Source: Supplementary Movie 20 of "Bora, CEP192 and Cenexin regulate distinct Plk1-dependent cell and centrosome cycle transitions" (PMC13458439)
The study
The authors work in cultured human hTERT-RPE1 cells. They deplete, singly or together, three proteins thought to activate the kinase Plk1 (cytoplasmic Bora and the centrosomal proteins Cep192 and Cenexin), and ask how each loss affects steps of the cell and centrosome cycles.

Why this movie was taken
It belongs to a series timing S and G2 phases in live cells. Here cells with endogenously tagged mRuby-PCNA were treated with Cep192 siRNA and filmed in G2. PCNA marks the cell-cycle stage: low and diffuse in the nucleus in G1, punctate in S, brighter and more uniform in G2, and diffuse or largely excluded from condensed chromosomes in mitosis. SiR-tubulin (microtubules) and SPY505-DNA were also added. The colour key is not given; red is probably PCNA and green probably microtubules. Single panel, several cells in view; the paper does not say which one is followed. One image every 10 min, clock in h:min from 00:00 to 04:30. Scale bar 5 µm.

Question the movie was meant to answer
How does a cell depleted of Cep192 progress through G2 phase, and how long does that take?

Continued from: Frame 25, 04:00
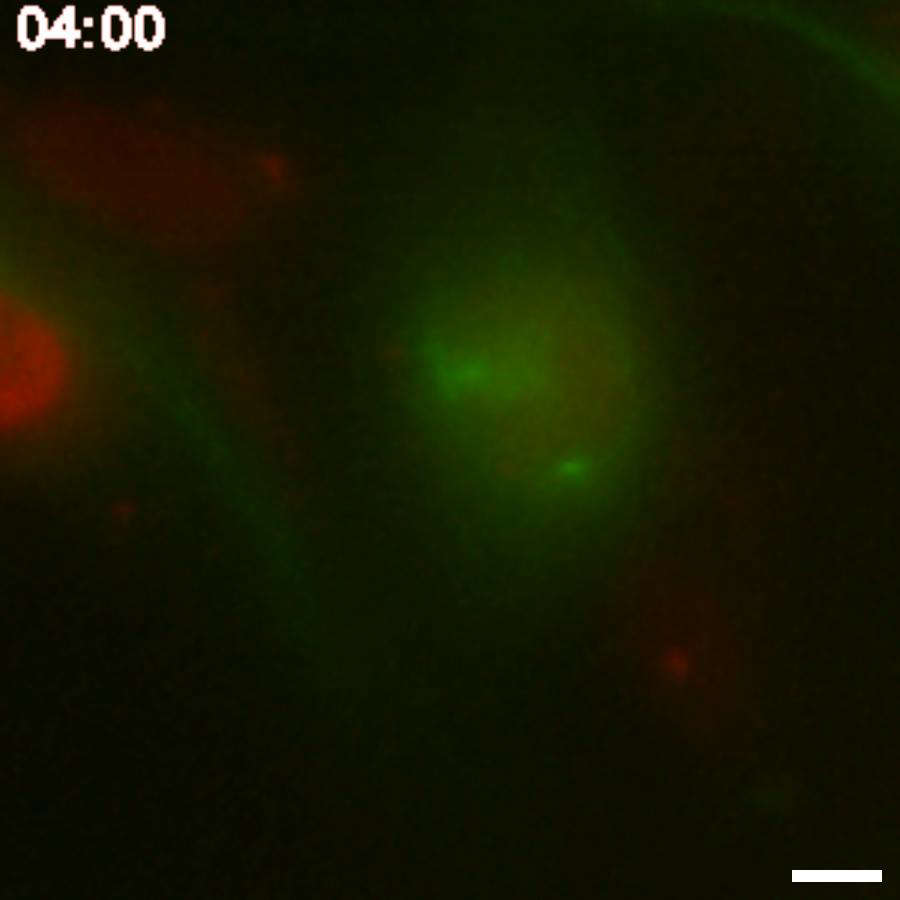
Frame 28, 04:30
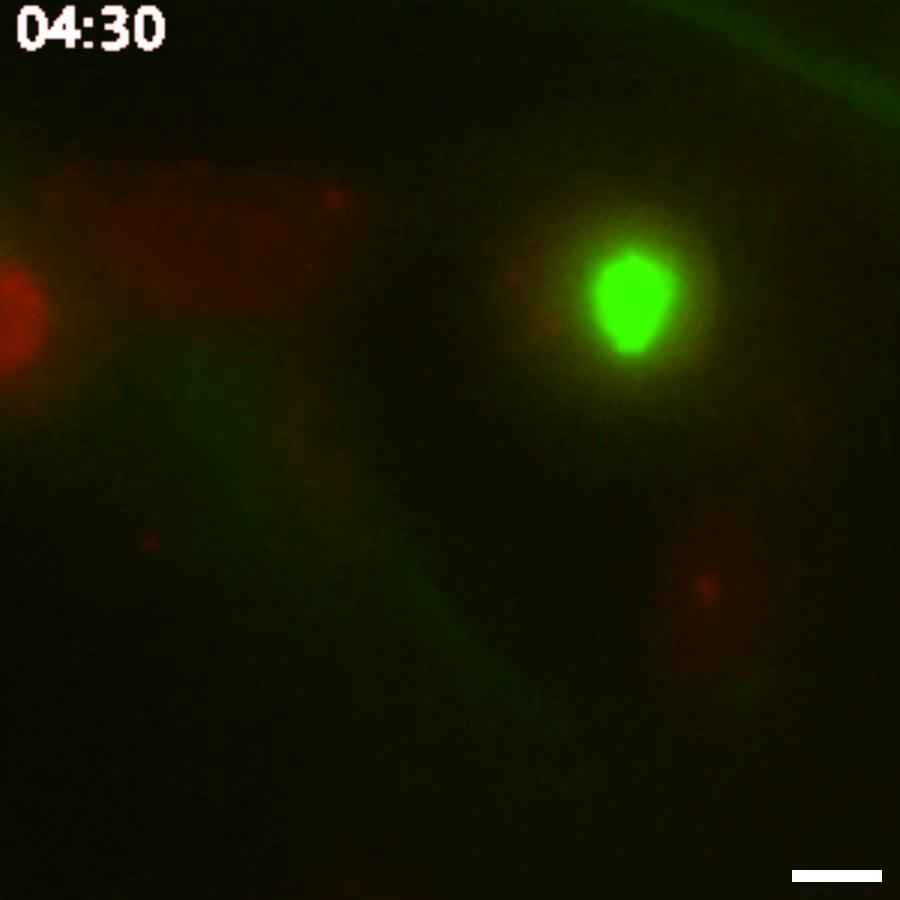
The cell committed to mitosis builds a dense spindle: between 04:00 and 04:10 its faint nuclear PCNA patch gives way to diffuse signal around an intense tubulin mass, so the nuclear envelope has now broken down. Released tubulin, mitotic kinases and Ran-GTP around chromosomes probably drive this rapid assembly, supplementing centrosomal nucleation, which may be weakened by low Cep192.

The mass is two-lobed, about 6–7 µm long, and shows a side gap at 04:20, fitting a short bipolar spindle with microtubule-poor chromosomes between its halves. It rotates and shifts several micrometres, as a spindle can in a rounded, loosely held cell. By 04:30 it is compact and tapered, through tilting toward the viewer or partial pole collapse; saturation hides the poles. In other RPE1 work, losing the Cep192–Aurora A interaction shortens spindles (PMC11574021), so a true shortening is possible. No anaphase or cleavage follows, but 20–30 minutes after envelope breakdown is too early to call arrest.

If the PCNA spot lost at 00:30–00:40 marked the end of S, G2 lasted 3 h 20–40 min up to envelope breakdown. Neighbouring nuclei stay intact.

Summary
In G2, PCNA stays nuclear after its replication foci disappear. Plk1 and Aurora A then help drive Cdk1 activation, which rounds the cell, breaks down the nuclear envelope and replaces interphase microtubules with a spindle. Cep192 normally concentrates these kinases at centrosomes.

Here the cell with the fainter nucleus starts with a single intense PCNA spot, which fades to a trace by 00:30 and is gone by 00:40, so it is probably leaving S phase. It migrates with an intact nucleus and interphase microtubules until 03:50, drawing out a long, anchored process by 03:20. By 04:00 it has rounded, withdrawn the process and shows two tubulin foci about 8 µm apart, probably separated centrosomes. Its nuclear PCNA disperses by 04:10, and a dense spindle persists to 04:30 without anaphase.

The brighter-PCNA cell, probably in G2, remains in interphase until its nucleus partly leaves view. The rounded cell of 00:00–01:00 never divides; it probably dies at about 01:00–01:10, leaving a remnant beside its neighbour.

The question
The movie answers this partly. One cell treated with Cep192 siRNA completes G2 and enters mitosis. If its PCNA spot was the last replication focus (a trace at 00:30, gone by 00:40), G2 lasted 3 h 20–40 min, ending with rounding at 04:00 and PCNA dispersal at 04:10. Frames from 02:00 and 03:20 show even nuclear PCNA in between.

The study's control G2 film behaves alike: its last foci fade by 00:30 and its envelope breaks down between 04:20 and 04:30, giving about 4 h. The Cep192-depleted cell is therefore not visibly slower. One cell of each, without a measure of remaining Cep192, cannot exclude a modest effect. The start is the weaker end point, because a spot drifting out of focus would look the same; if the cell was already in G2 at 00:00, this interval is an underestimate.

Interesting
Another, dimmer nucleus carries a single PCNA spot from 02:30 to 04:30 at nearly constant brightness, whereas the timed cell's spot fades within about 30 minutes. A lasting spot may be slow late-replicating heterochromatin, a persistent PCNA body or a particle over the nucleus, so a single spot is an uncertain S/G2 marker. I am confident that it persists but not of what it is; an EdU pulse with z-stacks would tell whether it marks DNA synthesis.

The spindle is 6–7 µm long and ends as a compact mass about 5 µm across, although the tubulin foci were about 8 µm apart at 04:00; the control cell's first spindle is about 9 µm long. In other RPE1 work, losing the Cep192–Aurora A interaction shortens spindles (PMC11574021), so low Cep192 may do so here. Tilt and saturation make me only moderately suspicious. Z-stacks with centrin and γ-tubulin markers, longer filming and siRNA-resistant Cep192 would test this.

The probable dying cell's remnant travels with the brighter-PCNA nucleus for over an hour, suggesting adhesion or engulfment by an epithelial neighbour. I am fairly sure they move together, but unsure about uptake. A membrane marker, a pH-sensitive dye and an annexin V or caspase reporter could distinguish these and confirm death.

